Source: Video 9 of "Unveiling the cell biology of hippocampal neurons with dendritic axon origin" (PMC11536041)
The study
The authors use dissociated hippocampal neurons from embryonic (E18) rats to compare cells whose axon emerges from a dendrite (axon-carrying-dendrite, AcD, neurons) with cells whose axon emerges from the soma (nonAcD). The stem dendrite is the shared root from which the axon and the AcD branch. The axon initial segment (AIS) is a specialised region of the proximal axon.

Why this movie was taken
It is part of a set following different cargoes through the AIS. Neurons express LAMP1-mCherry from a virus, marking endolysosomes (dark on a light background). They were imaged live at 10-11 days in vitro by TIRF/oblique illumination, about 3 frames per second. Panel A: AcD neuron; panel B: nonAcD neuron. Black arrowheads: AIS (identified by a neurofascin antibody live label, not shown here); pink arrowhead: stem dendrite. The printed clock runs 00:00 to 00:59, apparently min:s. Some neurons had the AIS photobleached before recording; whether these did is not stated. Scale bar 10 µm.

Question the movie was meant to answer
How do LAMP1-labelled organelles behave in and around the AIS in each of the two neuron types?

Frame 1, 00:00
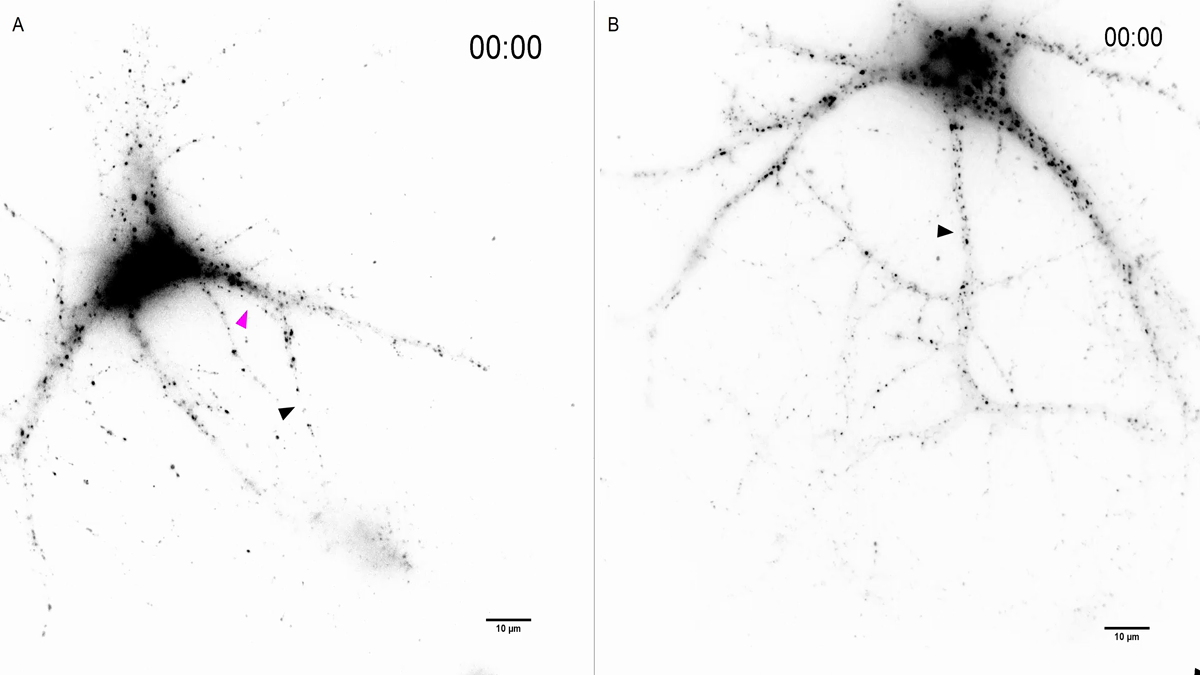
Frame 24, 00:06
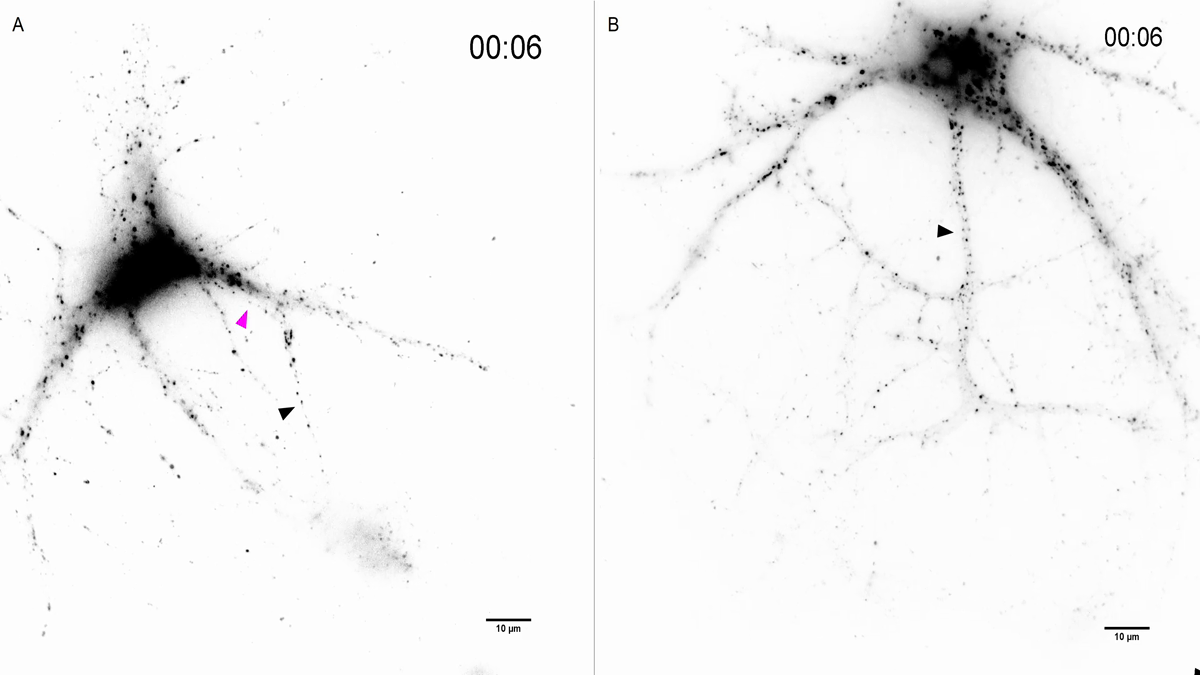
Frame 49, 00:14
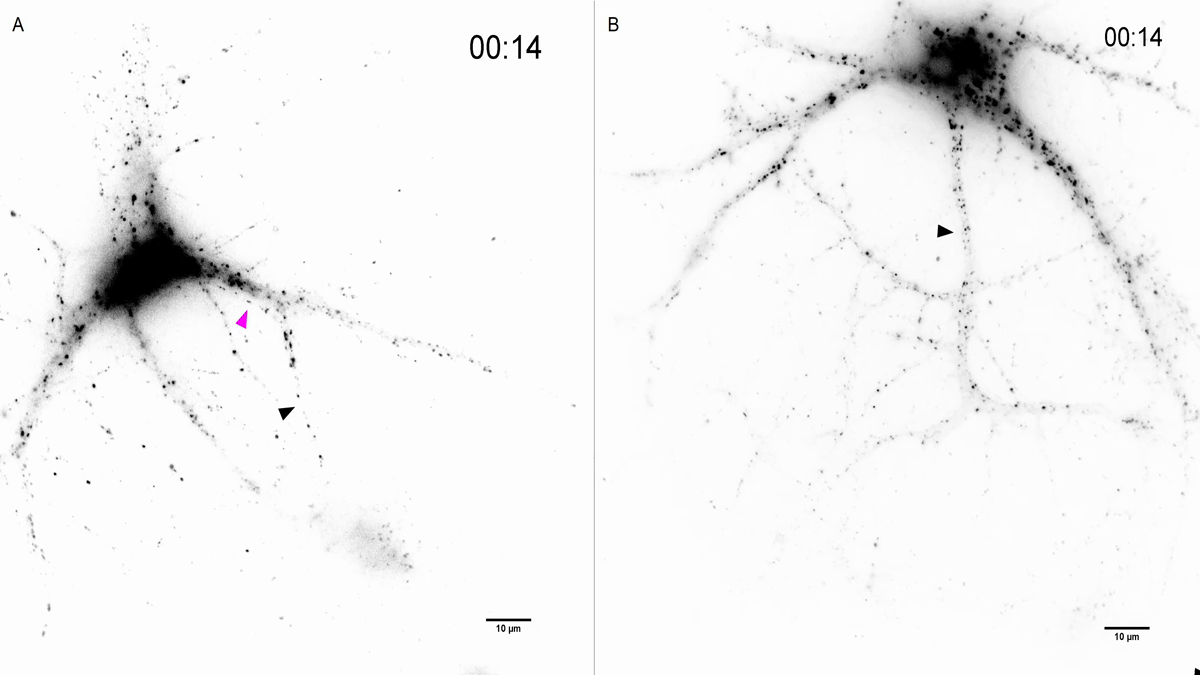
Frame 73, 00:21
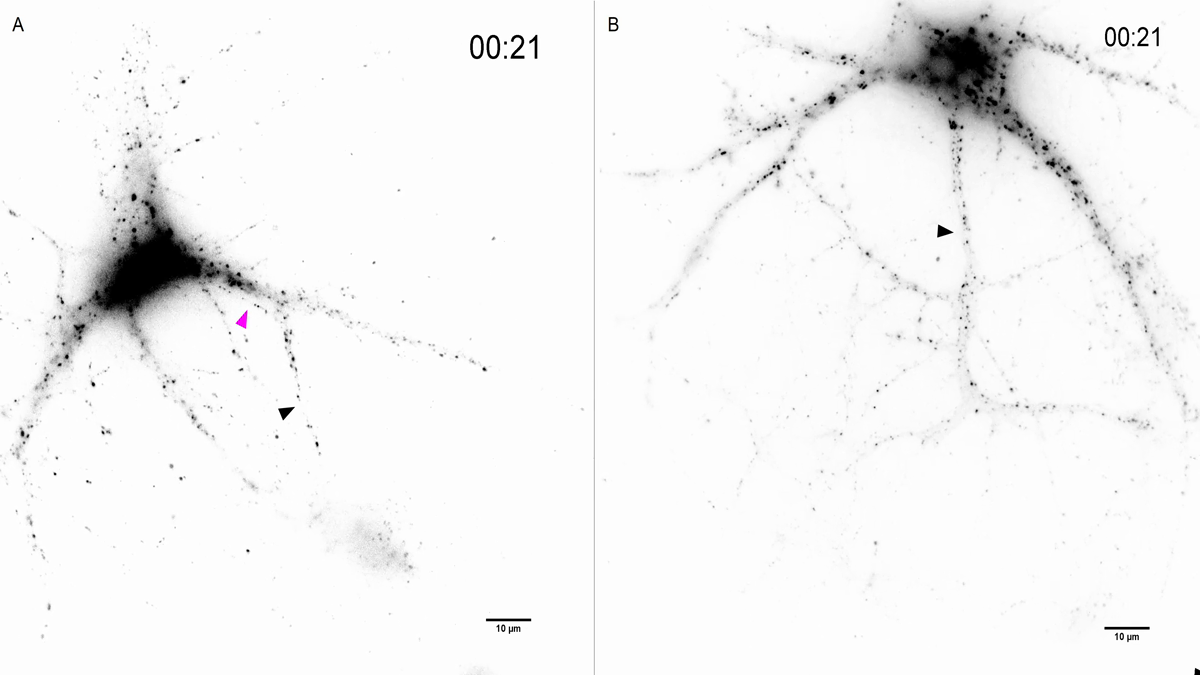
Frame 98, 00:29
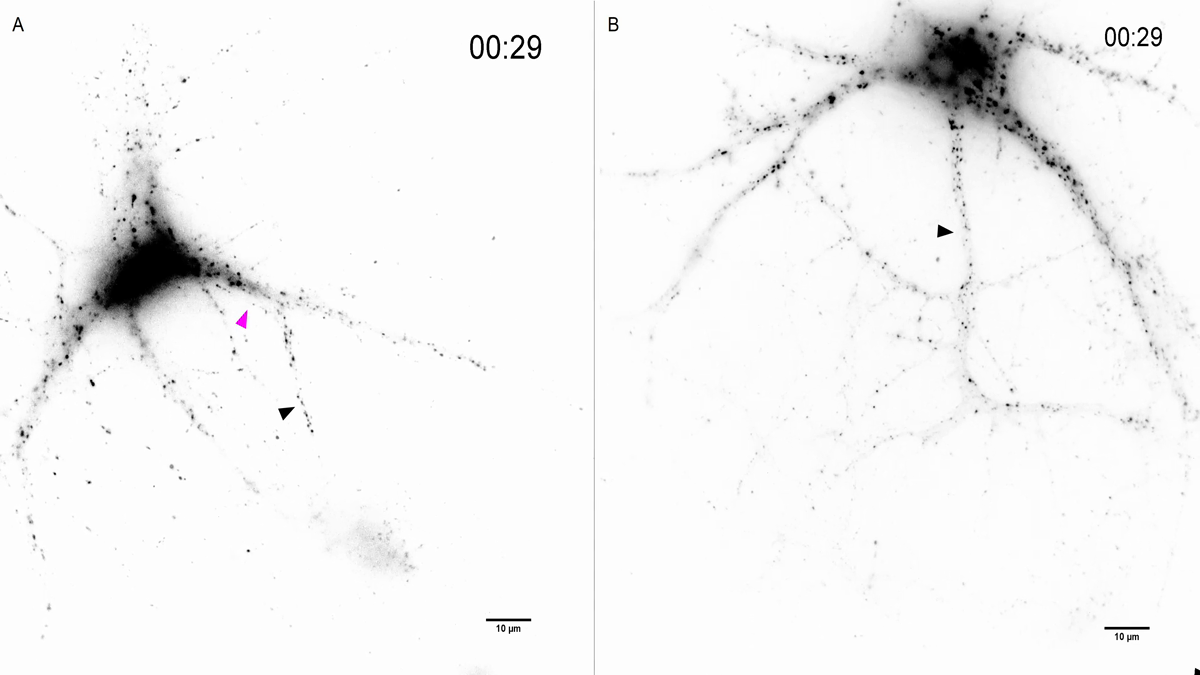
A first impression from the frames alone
A held group of endolysosomes at the axon root persists while exchanging members with the axon. Seen: several large LAMP1 organelles stay clustered in this stretch for the whole minute. One dark member creeps out and a pale carrier then leaves toward the AIS (about 00:14-00:21). Clear inward carriers end at the group's outer edge by about 00:14, 00:43 and 00:58. The group is therefore exchangeable, not an inert clump. Inference: it could be a docking or remodelling station where axon and dendrite diverge, held by ER contacts, actin patches, or a switch between motors or tracks. A simple polarity clash is less likely, since comets in most of a comparable stem run outward. Caveat: one AcD cell, AIS limits not shown, and the nonAcD axon base also holds many parked organelles, so the group may be the ordinary axon-base pool moved to a dendrite.

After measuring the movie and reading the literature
Parked endolysosomes just before the axon initial segment
In the one neuron filmed whose axon grows from a dendrite, a clump of endolysosomes sits just before the axon's initial segment for a minute while one clear member leaves and some incoming carriers stop there and others travel into it; why they park is untested.

What is missing comes first: this is one AcD neuron in the paper's only LAMP1 movie, with no ER, actin or motor label. No cause can be tested here.

The group itself is real. Several bright endolysosomes sit on the first stretch of axon for the whole minute with negligible drift. The paper's Fig. S3D shows this cell upside down with neurofascin; matching four spots puts the AIS start at y=351, so the core (y 322-345) lies directly before it and an outer pair at its edge. This fills a gap the first reader flagged.

Is it special? The persistent share of signal (0.44-0.55) equals that at the nonAcD axon base (0.46-0.55). But its layout is more stable across 55 s (correlation 0.50-0.65) than any of 17 nonAcD axon windows (maximum 0.30). Thick dendrite windows reach 0.85, so the stability is dendrite-like rather than unique. The first two AIS bins beyond it hold little persistent signal, though single parked organelles occur further out.

Exchange is partly confirmed. Two carriers clearly leave outward (frames about 52 and 68). The second follows the creep of a bright member that meets a resident at frames 57-63; a smaller spot then appears inward and a pale carrier departs. Division and overlap both fit. Of seven inward arrivals at the outer edge, two reach the core, two end at the outer pair, two are ambiguous and one is cut off by the movie's end. None of the reader's three examples is a clear stop at the edge. The core loses about half its signal, but so do several bleaching references.

The best account is a known kind of pre-axonal pool moved with the axon onto a dendrite. Lysosomes contacting ER tubules, dividing and entering the axon just before the AIS are published in hippocampal cultures (PMC8302662), and a pre-axonal zone at axons that emanate from dendrites is described for other cargo (PMC4814528). Actin-based parking, as in dendrites (PMC6669925), is a compatible rival. A polarity clash is unlikely because carriers pass both ways. Pre-bleaching of the AIS may exaggerate contrast.

The source paper plots these tracks in Fig. S3F and shows the cluster in S3D without comment; its LAMP1 numbers concern the AIS, and Figs 4 and S2 cover other cargo. What is left as new is the pool's place on a dendrite, in one cell. Measuring dwell before the AIS in the authors' 17 AcD and 20 nonAcD LAMP1 cells would settle it.

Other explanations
(1) A specialised AcD docking or remodelling station (about 15%). For: discrete clump, 55 s correlation above all 17 nonAcD axon windows, one possible division. Against: persistent share equals the nonAcD base; dendrite windows are as stable or more so; movers cross the core; n = 1. The paper's lack of difference in LAMP1 pausing (Fig. S3 O, P) concerns the AIS, not this stretch, so it does not test this.

(2) Dendrite-like parking on actin patches or myosin V (about 15%; may coexist with the main account). For: stability resembles dendrites; F-actin patches stall dendritic lysosomes (PMC6669925). Against: no actin label.

(3) Optical or bleaching contrast (about 10%). Oblique illumination favours organelles near the glass; high expressers had the AIS bleached first, and this soma is saturated. Against: parked organelles are visible in the AIS at frame 1. This could inflate the group-to-AIS contrast but not explain the clump's own stability.

(4) Polarity clash: unlikely. Carriers pass both ways here, and nearly 90% of stem-dendrite comets run outward in the paper. Polarity in this cell was not imaged.

(5) The frame 57-70 event is overlap of separate organelles rather than division: not excluded; 1 event, and intensities (4300, then about 2000 and 1500) do not decide.

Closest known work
Nearest: PMC8302662 (Özkan 2021; opened). Same: LAMP1 lysosomes at a region before the AIS in hippocampal cultures, dividing and entering the axon, agglomerating there when ER tubules or P180 are perturbed. Differs: described as somatic; no AcD neurons in the passages read. Left as new: the pool's position on a dendrite, between branch point and AIS, in 1 of 1 AcD cell.

PMC6669925 (opened): lysosomes stall at actin patches, in dendrites.

PMC4814528 (review; opened): pre-axonal exclusion zone, explicitly including the base of axons that emanate from dendrites, ending where AIS proteins begin; lysosomes listed as nonpolarised.

PMC13734103 (preprint; opened): AIS microtubules restrict degradative lysosomes from mature axons; no pool described in the passages read.

PMC5581344 (abstract only): myosin-V recruitment clusters cargo at the AIS.

PMC11536041 (source; opened).

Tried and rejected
Drift, saturation and spliced frames as causes: rejected. 'Inward carriers end at the outer edge': true for 2 of 7, false for 2 of 7, unresolved for 3 of 7. 'No more persistent than the nonAcD base': held for persistent share, failed for 55 s correlation. Depletion beyond bleaching: not established. Intensity conservation as proof of division: inconclusive. Pre-bleaching of the AIS as sole cause: unlikely but not excluded as a contributor. Searches on AcD trafficking and branch-point pausing gave no closer case.

